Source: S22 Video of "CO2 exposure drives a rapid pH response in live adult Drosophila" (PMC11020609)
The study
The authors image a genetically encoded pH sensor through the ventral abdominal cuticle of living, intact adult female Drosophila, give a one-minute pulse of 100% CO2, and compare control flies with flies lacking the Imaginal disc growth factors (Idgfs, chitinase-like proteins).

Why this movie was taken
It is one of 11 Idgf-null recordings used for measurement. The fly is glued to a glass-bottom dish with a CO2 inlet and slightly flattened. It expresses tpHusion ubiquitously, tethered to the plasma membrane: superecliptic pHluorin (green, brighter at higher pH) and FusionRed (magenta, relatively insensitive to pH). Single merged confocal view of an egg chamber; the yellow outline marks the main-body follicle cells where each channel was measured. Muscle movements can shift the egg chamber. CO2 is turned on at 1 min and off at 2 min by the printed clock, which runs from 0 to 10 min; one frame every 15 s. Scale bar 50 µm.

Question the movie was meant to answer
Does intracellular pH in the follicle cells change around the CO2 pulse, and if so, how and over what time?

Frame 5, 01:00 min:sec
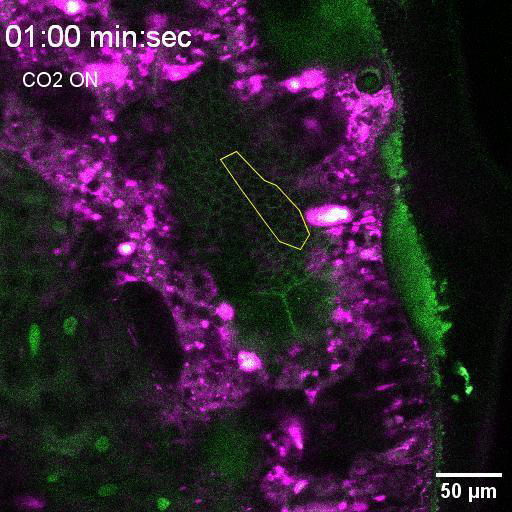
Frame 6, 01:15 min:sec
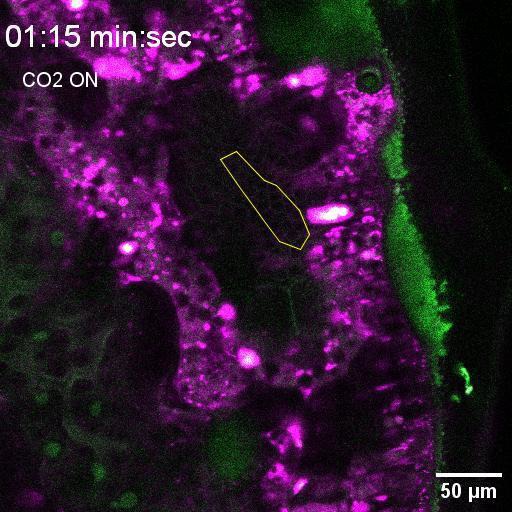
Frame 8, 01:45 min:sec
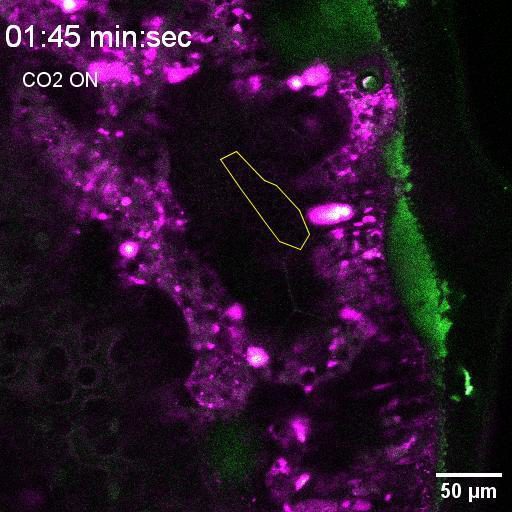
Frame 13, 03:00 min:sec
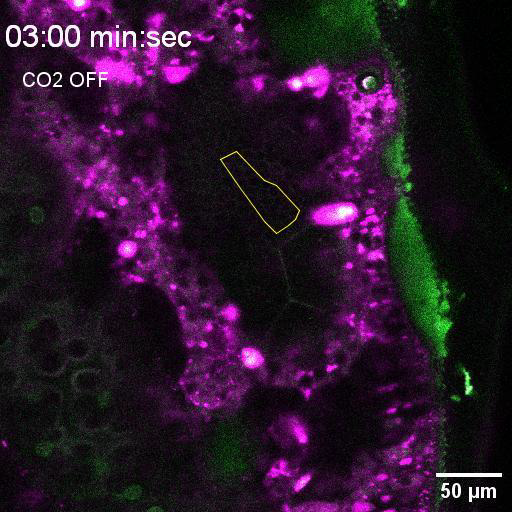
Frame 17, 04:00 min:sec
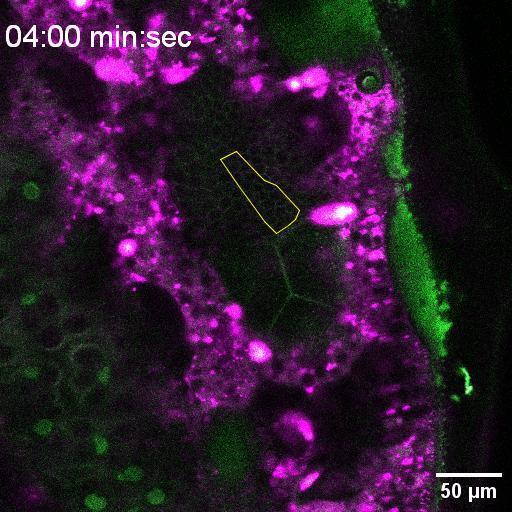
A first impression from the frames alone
A ring at the body wall, possibly a spiracle or large trachea, fills with signal late in the CO2 pulse and empties as pH recovers. Frames: before CO2 this ring, roughly ten micrometres wide, has a dark centre and a thin rim. By 01:45 (frame 8) a bright spot with signal in both channels fills much of it. The spot stays at 02:00-02:30, weakens from about 02:45 to 03:30, and the ring is dark again by 04:00 and to the end. The notes do not mention it. The spot brightens while the nearby cuticle and FusionRed dim by about a sixth, so a global light change cannot explain it. Established: insect spiracles respond to CO2, usually by opening. Inference: the ring may be a spiracle or tracheal trunk whose valve or wall moved into the section, or whose lumen filled with fluid. If so, the airway's own state changed during the pulse and may help set how fast CO2 leaves, which would affect how the slow pH recovery is read. A small focus shift onto a bright rim, or haemolymph pressure pushing a valve, are the main alternatives.

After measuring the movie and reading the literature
Bright ring probably reflects the shifting body wall
In one fly, a small dark ring beside the body wall lights up during a CO2 pulse, most likely because the wall shifts by a few micrometres and carries a bright object through the thin focal slice, although the ring's identity and the depth movement were not tested.

What could not be tested comes first. There is one ring, in one fly, in one optical plane. No depth stack exists, the ring is unidentified, and I ran the decisive test in this movie only.

The brightening itself is real. A disc about 10 um across, inside a dark ring nearer 17-20 um, rises from about 47 (green) and 25 (red) to 192 and 202 at 02:15, then fades over about three minutes. It grows from a crescent and withdraws to the same crescent.

The reader ruled out a wider change because nearby cuticle dimmed. That holds only for inner cuticle. Fourteen patches at the outer edge brighten, though I found them by their correlation with the disc, and green beads appear outside the wall. In 12 trackable rows the edge moves out by about 2.8 um; several other rows do not move.

If the disc is a fixed object carried through focus, its brightness should depend only on wall position, going out or coming back. It does: the falling limb predicts the four rising-limb frames to within 0.026 of full scale. Tissue acidification misses by 0.46 on the same test. Images at similar wall positions also match (frames 8 and 14: 0.967 red, 0.985 green), better than adjacent frames 8 and 9 (0.757, 0.850), although faint-end matches fall to 0.85. Equal green and red, while the sensor's green is dim elsewhere, suggests autofluorescent cuticle; that is inference.

One measurement goes against a simple rigid shift. The fat around the ring moves about 2 px and returns by frames 11-12, while the disc is still at three-quarters or more of its peak. The wall and the disc recover slowly together; the fat does not. A valve driven by the same force as the wall would fit too, so I keep 10% for a real airway change and 80% for a displaced wall.

None of five other movies contains the ring. Patches near the wall or field edge change around the pulse in four of four measured, but in different directions and not always with a clean return, so they do not establish one common wall movement.

The paper, in both figures, the Methods and the passages I read, does not mention the ring; it reports egg-chamber movement and names spiracles only as the entry route. Its R code was not opened. Bellymount already shows that CO2 quiets abdominal tissue movement. What remains is a small caution for single-plane intensities near the wall of this fly, and no evidence that the airway changes how fast CO2 leaves.

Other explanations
1. A spiracular valve or atrium moves in response to CO2: about 12% (1 event). For: ring near the wall; spiracles respond to gas, and constrictor muscles relax in anoxia; the surrounding fat recovers before the disc does. Against: disc tracks wall position on both limbs, and distant wall patches brighten too. A valve driven by the same tone or pressure as the wall is not excluded.
2. Lumen fills with fluid: about 3%. Against: green rises as much as red though the sensor is membrane-tethered and dims in acid; the crescent retraces itself. Weak for autofluorescent or reflecting fluid.
3. pH effect on the reporter in the disc: about 1%. The disc stayed dark while tissue green loss reached 0.67-0.89 of its maximum (frames 6-7), and red rises.
4. Noise, compression, splicing: under 1%; smooth over more than 10 frames in both channels. The remaining few per cent is unassigned.
Within the best explanation, stage or focus drift as the source of the shift is possible, about 20%; onset 15-30 s after CO2 and the slow return favour movement of the fly. Spiracle, trachea and bristle socket cannot be told apart here.

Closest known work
Nearest: PMC7004386 (Bellymount, opened by keyword passages): CO2 inhibits tissue movement during confocal imaging through the abdominal cuticle (S4 Movie), and tracheae are shown arising at cuticular spiracles. Same: CO2 changes abdominal movement and the section imaged. Left as new: only a measured, roughly 3-um wall shift around a one-minute pulse in one fly; no ring in the passages read.
PMC11020609 (source, opened): same movie; egg-chamber movement and CO2 entry through spiracles; no ring or wall shift in passages read.
PMC4609961 (opened by passages): cites block of neuromuscular glutamate receptors by CO2; a possible, untested cause of wall relaxation. Behavioural study, no imaging of this kind.
PMC2092388 (opened by passages): anoxia relaxes Drosophila spiracle muscles, inferred from water vapour; no imaging of the valve.
PMC11708215 (Bellymount-PT): seen in search only, not opened.

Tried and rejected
Follicle ROI traces from the drawn outline failed (NaN); mean green over the egg-chamber area was used. Saturation, noise and splicing rejected. Simple x-y drift rejected: about 2 px near the ring, too little for a 10-um disc. Wall edges jumped or stayed still at some rows (10, 100, 280, 300, 400 and others), so only 12 trackable rows were averaged. A yellow spot near the wall of S21 is bright before CO2 and is not a match. Other movies do not give a uniform pattern: S21 patch dims in both channels with up to 6 px shift; S1 red rises 53 to 89 with no x-y shift; S2 shifts up to 2.4 px with falling signal; S5 red rises to 63 but ends at 30, below its start of 55, so it is not a clean return. Not run: wall-edge and hysteresis test in the other movies. Cannot be run: z-stack, transmitted light, air or nitrogen pulse. Literature searches gave nothing closer.

